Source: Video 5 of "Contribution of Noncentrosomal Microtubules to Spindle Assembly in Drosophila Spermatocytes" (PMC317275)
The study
The authors film living Drosophila primary spermatocytes in meiosis I by time-lapse confocal microscopy. They compare control cells with cells whose centrosomes are kept at the plasma membrane, by mutation in asp or by colcemid treatment, and ask where spindle microtubules come from and what the spindles can do.

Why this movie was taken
It is the control for the chromosome movies of asp and colcemid-treated cells. The cell carries two transgenes: GFP–α-tubulin (microtubules, in asters and spindle) and the histone fusion His2AvD–YFP (chromosomes). The two signals were told apart by overlaying two recorded channels. The paper does not state the display colours; in the frames, yellow-green is probably tubulin and red probably the histone. Single panel, with neighbouring cells partly in view. 15 frames; no clock or scale bar is visible in the frames supplied. Most recordings in the study were taken every 15–30 s, but the interval for this file is not stated.

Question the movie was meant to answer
How do the chromosomes and microtubules of a control spermatocyte behave during the first meiotic division?

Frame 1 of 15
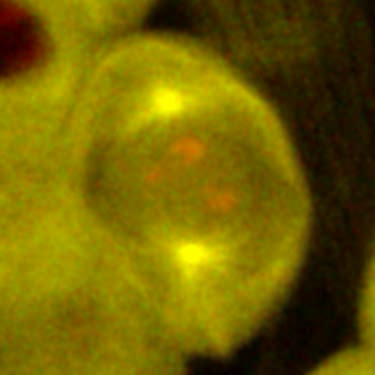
A Drosophila primary spermatocyte is preparing to separate its homologous chromosomes in meiosis I. GFP–α-tubulin reports its microtubules and His2AvD–YFP its chromatin. Normally two centrosomes, each with a centriole pair, nucleate asters that move to opposite sides of the nucleus. After the envelope becomes permeable, microtubules capture the paired homologues (bivalents), align them, and pull the homologues apart before the cell divides. This cell, with its centrosomes in place, sets the baseline for asking what spindles built without centrosomes at the nucleus can do.

The cell is probably at the prophase–prometaphase transition. Two compact asters already face each other across the nuclear region, so centrosome separation is essentially complete, and their microtubules spread around that region and into the cytoplasm. No spindle fibres cross between them yet. Three separate histone masses lie scattered inside, as expected for condensed bivalents that have not congressed. They probably include the two large autosomal pairs and the sex pair; the tiny fourth chromosomes would be hard to resolve.

The nuclear region holds less tubulin than the cytoplasm, but clearly more than the dark body in a neighbour, probably an intact nucleus. Soluble tubulin has therefore probably begun to enter, although out-of-focus cytoplasm could add to this signal.

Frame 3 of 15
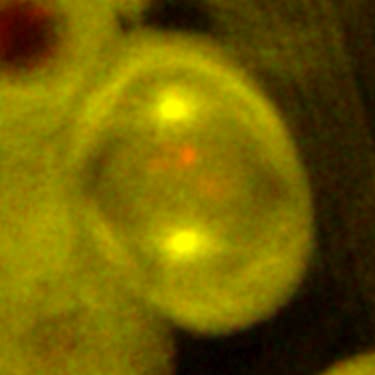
The spermatocyte is moving into prometaphase: its two asters draw inward, shortening the distance between them by roughly an eighth, while tubulin signal in the former nuclear region rises from about 70% to about 85% of the cytoplasmic level. That supports the earlier idea that the nuclear envelope has become permeable. In these cells the envelope opens mainly beneath the centrosomes and persists at the sides (PMC5957430), so it need not have collapsed. Microtubules growing through the polar openings could draw the asters together, but a second control cell in this study keeps its asters at a steady distance at this stage, so a slight tilt of their axis is also plausible.

The asters lose their longest cytoplasmic streaks, probably because entry into division makes microtubules shorter and more dynamic. The cell's tapered end also rounds up, as expected from rising cortical tension.

The bivalents gather: the masses near one aster come closer together, and the third shifts toward them. In other fly spermatocytes, growing microtubules concentrate bivalents even when kinetochores are inactive (PMC5957430), so this need not mean kinetochore capture. No kinetochore fibres are resolved and no metaphase alignment has formed. The third mass's dimming probably reflects focus rather than chromatin loss.

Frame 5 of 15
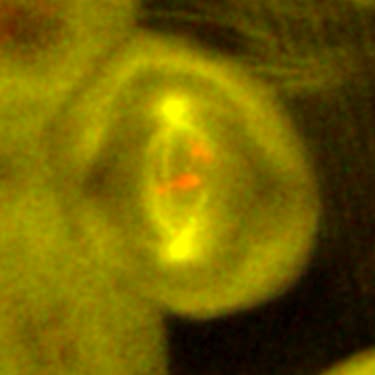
The spermatocyte has built a bipolar spindle and is in prometaphase. Fibres first fan inward from both asters, then sharpen into bundles that bow from pole to pole around a tubulin-poor centre. The asters may supply part of this array, but in other fly spermatocytes most of the first microtubules inside the nuclear space grow from neither centrosomes nor kinetochores and are bundled into the poles afterwards (PMC5957430). The envelope that persists around this space could give the spindle its bowed outline. The asters reach their closest approach, then move apart by only about 3%, as expected if crosslinked antiparallel microtubules begin to resist inward pull.

The bivalents first crowd together: all three histone masses come to lie in or near one half of the forming spindle. Then they move separately. Two masses now lie near the equator, while another sits off to one side, closer to one pole. Their paths cannot be matched with certainty, but if their side-to-side order is kept, one has moved poleward as two reached the middle. In these cells the first such jumps usually follow capture by one pole; reversal of a wrong attachment is seen only about once per cell (PMC5957430). Alignment is therefore incomplete. The histone mass that had dimmed is bright again, supporting a focus effect.

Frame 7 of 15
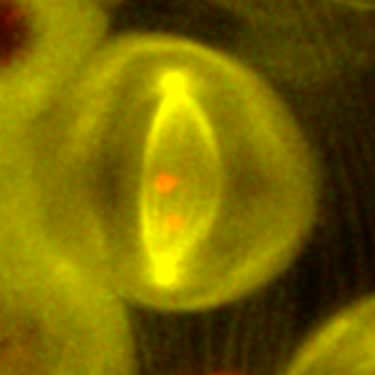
The spermatocyte is lengthening and strengthening its spindle while its bivalents remain unaligned, so it is probably still in prometaphase. The poles move apart by nearly 40%, about a tenth in the first step and the rest in the second, ending close to the cortex. Sliding of crosslinked antiparallel microtubules, with growth at their plus ends, could drive this. Tilt of the spindle into the focal plane could add to the apparent length, but a second control cell in this study also lengthens its spindle by more than half before anaphase, so most of the growth is probably real. Tubulin is recruited into thick lateral bundles, and fine fibres now cross the formerly tubulin-poor interior.

The bivalents are still being repositioned. In the first step the brightest histone mass stays near the equator and two others lie together toward one pole. In the second, one mass remains near the equator and a single one lies in the opposite half-spindle. A bivalent may have crossed the equator and another may have joined the central mass, but neighbouring cells also change most in this step, so a focus shift may have hidden one bivalent and revealed another. The two visible masses do not form matching sets moving to opposite poles, so this elongation is not evidence of anaphase.

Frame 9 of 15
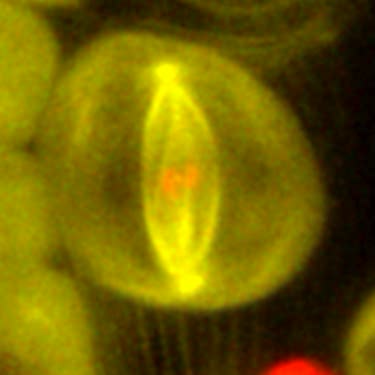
The spermatocyte has brought its visible bivalents together at the spindle equator and is now probably at or close to metaphase I. The histone mass lying toward one pole stays off-centre at first, while the equatorial mass stretches along the spindle axis. By the end, the histone signal forms two adjoining patches almost midway between the poles. The stretching suggests homologues being pulled toward opposite poles while still linked, the tension that stabilises correct attachments. Two overlapping bivalents could look similar, and a focus shift, suggested by changes in neighbouring cells, could hide one still unaligned.

Microtubules inside the spindle are organised into stronger bundles. One runs from a pole to the histone patches and is probably a kinetochore fibre, the first resolved here. The poles move apart by roughly another tenth, more slowly than before, and the axis tilts slightly. Because the histone signal converges rather than splitting poleward, this is still spindle maturation, not anaphase.

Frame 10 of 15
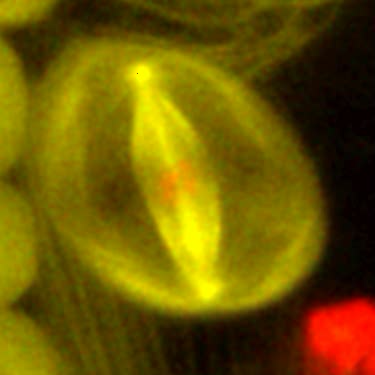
The spermatocyte is holding its bivalents at the equator of a strengthening spindle, supporting metaphase I. The two histone patches stay side by side midway between the poles, each slightly drawn out along the spindle axis, with no poleward split. Thick tubulin bundles now reach this region from both poles, where only one was clear before. They are probably kinetochore fibres gaining microtubules as opposing pulls stabilise attachments, although overlapping non-kinetochore bundles could contribute.

The poles move apart by only about 6%, and the spindle becomes slightly narrower, so this may be continued maturation or a small change in focus. Its axis turns by roughly ten degrees, but neighbouring cells and nearby fibres also shift, so this is not clear evidence of cortical forces rotating the spindle.

Tubulin also forms sharper arcs beneath the cortex, especially flanking one pole. These are probably astral microtubules extending toward the cell's middle, where, in other work, they help position the cleavage furrow. No furrow is visible yet.

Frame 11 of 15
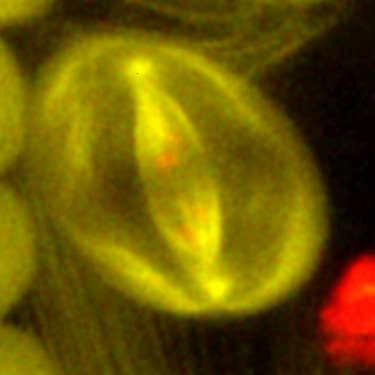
The spermatocyte has entered anaphase I and is pulling its homologues apart. The two side-by-side histone patches at the equator are replaced by a pair in each half-spindle, as expected if two bivalents split almost together. The gap between sets is now about a third of the spindle length, while the poles separate by only about 3%. Most of this movement is therefore anaphase A: the thick bundles linking chromatin to the poles, probably kinetochore fibres, shorten by depolymerising.

Drosophila males lack crossovers; other work shows that separase releases a special protein linkage between homologues, while protected centromeric cohesion keeps sisters together. That trigger is not visible here.

The spindle middle loses tubulin as the chromosomes leave, but side fibres persist and no dense central spindle has formed. Tubulin arcs beneath the cortex become thicker, consistent with growing astral microtubules, though focus may contribute. No furrow is visible yet.

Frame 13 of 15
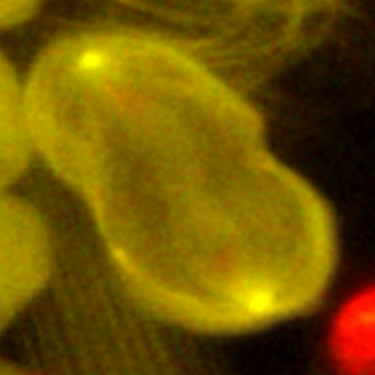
The spermatocyte finishes most of its chromosome-to-pole movement, then elongates its spindle and begins cytokinesis. In the first step, both histone sets move closer to their poles by roughly a fifth to a third, continuing anaphase A, and the two patches in each set merge into one diffuse mass; the poles separate by about a tenth. In the second, the chromosome-to-pole distance barely changes, while the poles move apart by about another 14%. Anaphase B now dominates, probably through antiparallel microtubule sliding and cortical pulling on asters.

The cell lengthens along the spindle, and its cortex indents on both sides between the chromosome sets. The spindle also turns by about 15 degrees, but the fibres lying beside the cell turn by a similar amount, so this probably includes movement of the whole cell. This first visible furrow probably reflects Rho-driven actomyosin contraction. Tubulin arcs persist beneath the cortex, one ending in a bright tip near the furrow; in other work on these cells, myosin gathers into a narrow band soon after such peripheral microtubules touch the equatorial cortex (PMC4029619).

The pole-to-chromatin bundles and sharp side fibres have faded and tubulin is spread more evenly through the cell, consistent with spindle disassembly, though focus may contribute. No compact central spindle is resolved yet.

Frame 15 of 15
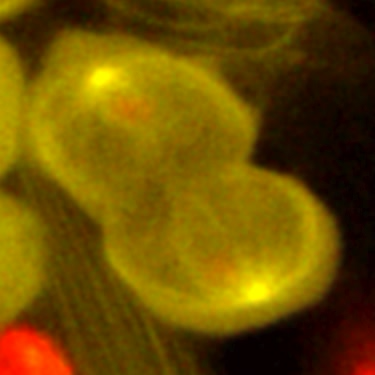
The spermatocyte is deepening its cleavage furrow while the separated homologues stay clustered near opposite asters, so it is in late anaphase or early telophase I. The furrow narrows the cell's waist by roughly a tenth, mostly in the first step and more deeply on one side, probably through actomyosin contraction. A broad bridge still joins the two future secondary spermatocytes, so cytokinesis is unfinished.

Spindle elongation has stopped. The poles come about 10% closer, again mostly in the first step, and withdraw from the cortex; the asters may be losing outward cortical pull as the halves round up. Neighbours also change, however, so tilt or focus could shorten the apparent distance. Each histone set remains a single diffuse patch and moves about a fifth closer to its aster, more than uniform foreshortening of the spindle would give. Remaining pole-directed pull could do this, or cytoplasmic flow from the furrow, which has been suggested in these cells (PMC5957430). Nuclear re-formation is not visible.

Tubulin arcs still run from the asters beneath the cortex, and faint fibres lie behind the furrow, without a compact central spindle. Because dividing fly spermatocytes normally build a prominent one (PMC8870657), it may be out of focus or not yet assembled. This control therefore segregates its visible homologues to both halves and begins to divide between them.

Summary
A control spermatocyte uses two centrosomal asters as the poles of a bipolar spindle, aligns its paired homologues, separates them and begins to divide. Times are frame numbers, because no interval is given. Meiosis I took close to an hour in other work (PMC5957430), so frames are probably minutes apart, and perhaps unevenly spaced.

In frames 1–3 the asters face each other across the former nucleus while tubulin enters, as expected after the envelope becomes permeable. By frame 5 microtubules link the poles, but the bivalents are still unaligned. From frame 5 to 9 the poles move apart by about half, lateral bundles thicken, and the visible bivalents reach the equator. Probable kinetochore fibres then reach them from both poles, supporting metaphase I in frame 10.

By frame 11 the homologues have separated, mainly by chromosome-to-pole movement (anaphase A). Spindle elongation (anaphase B) dominates by frame 13, when a furrow appears. By frame 15 the poles have come about 10% closer, the chromosomes lie nearer their asters, and each half holds an aster and a chromosome patch, but a broad bridge remains. Fibre shortening, antiparallel sliding and actomyosin contraction probably drive the main steps; none is measured directly.

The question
The movie answers the question clearly for the main sequence and partly for the details. Microtubules form two asters (frame 1), then a fusiform spindle (frames 5–9). Visible bivalents crowd together (frame 4), move separately, converge on the equator (frames 9–10), split into two sets (frame 11) and end near opposite asters (frames 13–15) as the cell furrows. This is a useful baseline for asp and colcemid-treated cells.

It does not show every bivalent, so complete and accurate segregation is unproven. Nor does it give rates, completed cytokinesis or the origin of individual microtubules: asters are prominent, but in other work most of the first microtubules inside the nuclear space grow from neither centrosomes nor kinetochores (PMC5957430). One cell cannot show variability.

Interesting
1. The spindle does somewhat more than half of its lengthening before anaphase (frames 4–10, about 70% longer) and the rest after it (to frame 13), with poles nearing the cortex while bivalents are still aligning. Another control cell in this study, filmed for microtubules, also lengthens its spindle by more than half before any sign of anaphase, so tilt is unlikely to explain it all. Confidence is good for the lengthening, low for its cause: sliding or cortical pulling could drive it. Three-dimensional pole tracking, with kinesin-5 or dynein disrupted, would test this.

2. The spindle axis turns by about 30 degrees between frames 9 and 15, but neighbouring fibres turn by roughly 12–14 degrees, so a good part may be movement of the whole cell. The furrow's two indentations sit at different levels, so it lies about 15 degrees off a right angle to the final axis. The furrow site may be set before the spindle stops turning. Confidence is low, because one indentation is shallow. Tracking cortical landmarks, then ablating one aster, would test it.

3. Furrowing begins while subcortical tubulin arcs are visible but no compact central spindle is resolved (frames 13–15). This fits other work in which peripheral microtubules reach the equatorial cortex before myosin concentrates there, and furrowing then compresses peripheral and interior bundles into one central spindle (PMC4029619). Whether the arcs alone are enough is doubtful, since mutants with defective central spindles fail to build the actin ring (PMC8870657), and central bundles here could be out of focus. Z-stacks with labelled Pavarotti (a central-spindle kinesin) and myosin, plus local cutting of the arcs, would test it.

